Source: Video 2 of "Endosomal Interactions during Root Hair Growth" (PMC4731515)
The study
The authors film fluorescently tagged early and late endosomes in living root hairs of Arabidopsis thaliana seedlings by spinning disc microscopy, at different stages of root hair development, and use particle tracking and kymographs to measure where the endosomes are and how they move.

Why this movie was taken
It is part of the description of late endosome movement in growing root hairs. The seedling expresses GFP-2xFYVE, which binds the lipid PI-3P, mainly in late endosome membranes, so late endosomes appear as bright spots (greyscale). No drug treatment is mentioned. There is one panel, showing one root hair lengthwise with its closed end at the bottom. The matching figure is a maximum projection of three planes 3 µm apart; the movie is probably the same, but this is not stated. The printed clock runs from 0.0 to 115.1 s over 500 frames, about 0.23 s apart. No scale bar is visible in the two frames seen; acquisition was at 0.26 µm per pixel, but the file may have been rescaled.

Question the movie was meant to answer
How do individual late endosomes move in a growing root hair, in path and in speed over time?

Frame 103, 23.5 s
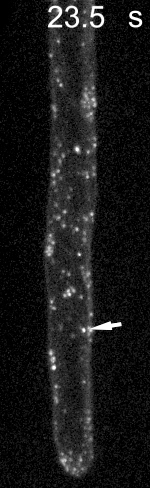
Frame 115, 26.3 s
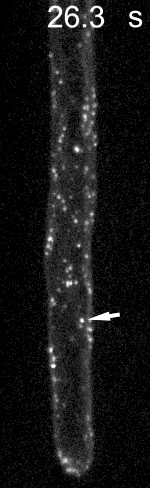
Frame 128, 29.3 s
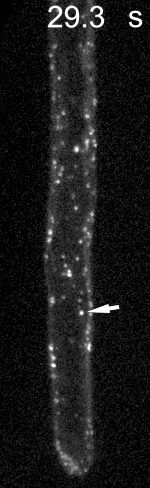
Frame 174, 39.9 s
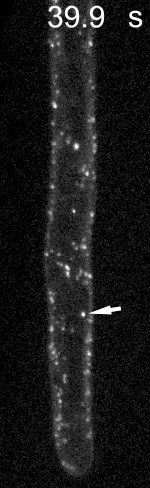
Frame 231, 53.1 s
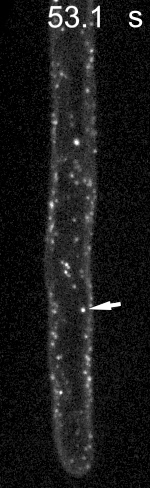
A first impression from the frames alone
Endosome behaviour across the hair appears to switch together near 30 s and again near 85–90 s. The notes report several changes separately, but they cluster in time. Seen: around 29–32 s the arrowed endosome stops its baseward run and edges back, the mid-shank bunch stops creeping, the apical group starts to leave along the opposite flank, and the lower arrow-side flank turns tipward. Around 85–92 s the arrowed spot runs baseward again, the bunch begins to rearrange, export along the opposite flank fades, and endosomes near the tip start climbing the arrow-side flank. The slow inner bodies therefore move baseward mainly when the loop around the apex is absent, and stall while it operates. Established: myosin XI and actin organisation jointly determine streaming patterns. Inference: a hair-wide change in streaming or in the dominant actin cables may set the motion of organelles that otherwise look individually controlled. With one hair and two switches, coincidence is possible, as is slow rotation of helical lanes through the imaged planes.

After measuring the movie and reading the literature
Same-side return traffic pauses at one hair tip
In one growing root hair, fast returns of endosomes along the side they arrived on were seen near the tip up to 26.5 s, not for the next 63 s, and again from 89.7 s, while the hair as a whole kept its directions of traffic.

The tests the claim most needs, a full volume with an actin marker and a second hair, cannot be run on these files; the other movies are too short, crowded or overlaid. The test of the tip change that respects clustering is only borderline, 0.04-0.07.

A growing root hair is a long tube in which endosomes travel along actin cables. The first reader proposed that the whole hair changes state near 30 s and again near 85-90 s, and that slow inner bodies move only when the loop round the apex is off.

The basic traffic does not switch. On the upper left flank endosomes run towards the base, and on the upper right towards the tip, in all eleven time bins. Stops and starts over all tracks occur at a nearly constant rate, and neither proposed window stands out. Only two of ten regions have their early change point within 5 s of 30 s.

Parts are real. The arrowed endosome stops near 30 s and runs again near 87 s; the bunch stops near 30 s. The lower arrow-side flank turns more tipward across 30 s and left export strengthens, although that export was already running. But other slow bodies keep different timetables: one near the tip moves baseward from 30 to 55 s, the upper one creeps until about 45 s. Figure 4B of the paper also shows neighbours moving between 35 and 75 s. The common stall fails.

What remains is local. Near the tip on the arrival flank, returns across one line number five up to 26.5 s, none for 63 s, and twelve from 89.7 s; on the other flank they number five, fourteen and one before 30 s, from 30 to 87.5 s, and after. So the first epoch is mixed, and only the late change looks like a change of side. Slow creep persists in the gap. During 87.5-105 s tipward crossings also vanish at the very tip of the arrival flank, while they continue further back, so lanes may have shifted in depth.

The simplest account is a local change of turning route, about even odds; lanes leaving the imaged planes is a serious rival. Mitochondria are known to turn both on actin loops and on straight cables (PMC3953408). The source paper, in the passages and figures read, reports the stop-and-go endosome but not this. Verdict: hair-wide switching is not supported; a minute-long pause in same-side return was seen once, cause unknown.

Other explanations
1. Lanes moving out of, or rotating through, the imaged planes (about 35%). For: three planes 3 µm apart were projected for the figure, so depth may be missed; arrival and return on the right tip change together in 87.5-105 s. Against: tipward traffic stays on the right flank at y=340-415. Cannot be tested without a volume.
2. Hair-wide switch in streaming or cables (about 5%). For: arrowed spot at both times, bunch near 30 s, right lower flank at 30 s, left flank near 90 s, and an apical event count at the 90th percentile at 28-33 s. Against: flat event rates, scattered change points, constant upper-flank directions. Bodies that break the rule: lower bright body baseward 1.0-4.4 px/s from 30 to 55 s, upper one creeping to about 45 s; core y330-400 goes 3.3 to 7.9 px/s after 30 s.
3. Arrow, playback, fading or tracking artefact (about 5%). Against: the arrow is far from the tip after 30 s and masked; the gap is visible by eye in the filtered kymograph; mean intensity 22.5-24.2 after frame 50.
The remaining 5% is left open.

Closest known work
Nearest: PMC3953408 (opened). Mitochondria in Arabidopsis root hairs turn below the tip: in 16 s, 19 on an F-actin loop, 11 reversing on straight cables, 12 with no obvious bundle; opposite polarity on the two sides of the periplasm is proposed. Same: opposite flanks, and both loop and same-side turns. Left as new: late endosomes, and a 63-s pause of same-side return, in one hair. PMC3792037 (opened, passages only): XIK and actin dynamics; no lane switching there. PMC4731515 (source, opened): the same arrowed endosome. PMC13680970 (not opened, abstract opening only): indirect effects of some organelles' motion on others in leaf cells.

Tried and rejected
Whole-hair synchrony by event rate: flat. Two-change-point fits: scattered, and weak in several regions (mean-velocity R2 0.23-0.37 in three of ten), so those dates are loose; for right-tip flux the fit gives 21 and 88 s. Common stall of slow bodies: broken by the lower and upper bodies. A clean two-way alternation of sides: rejected, first epoch mixed. A fixed arrival lane: rejected near the tip. Repeat in other hairs: unreadable.

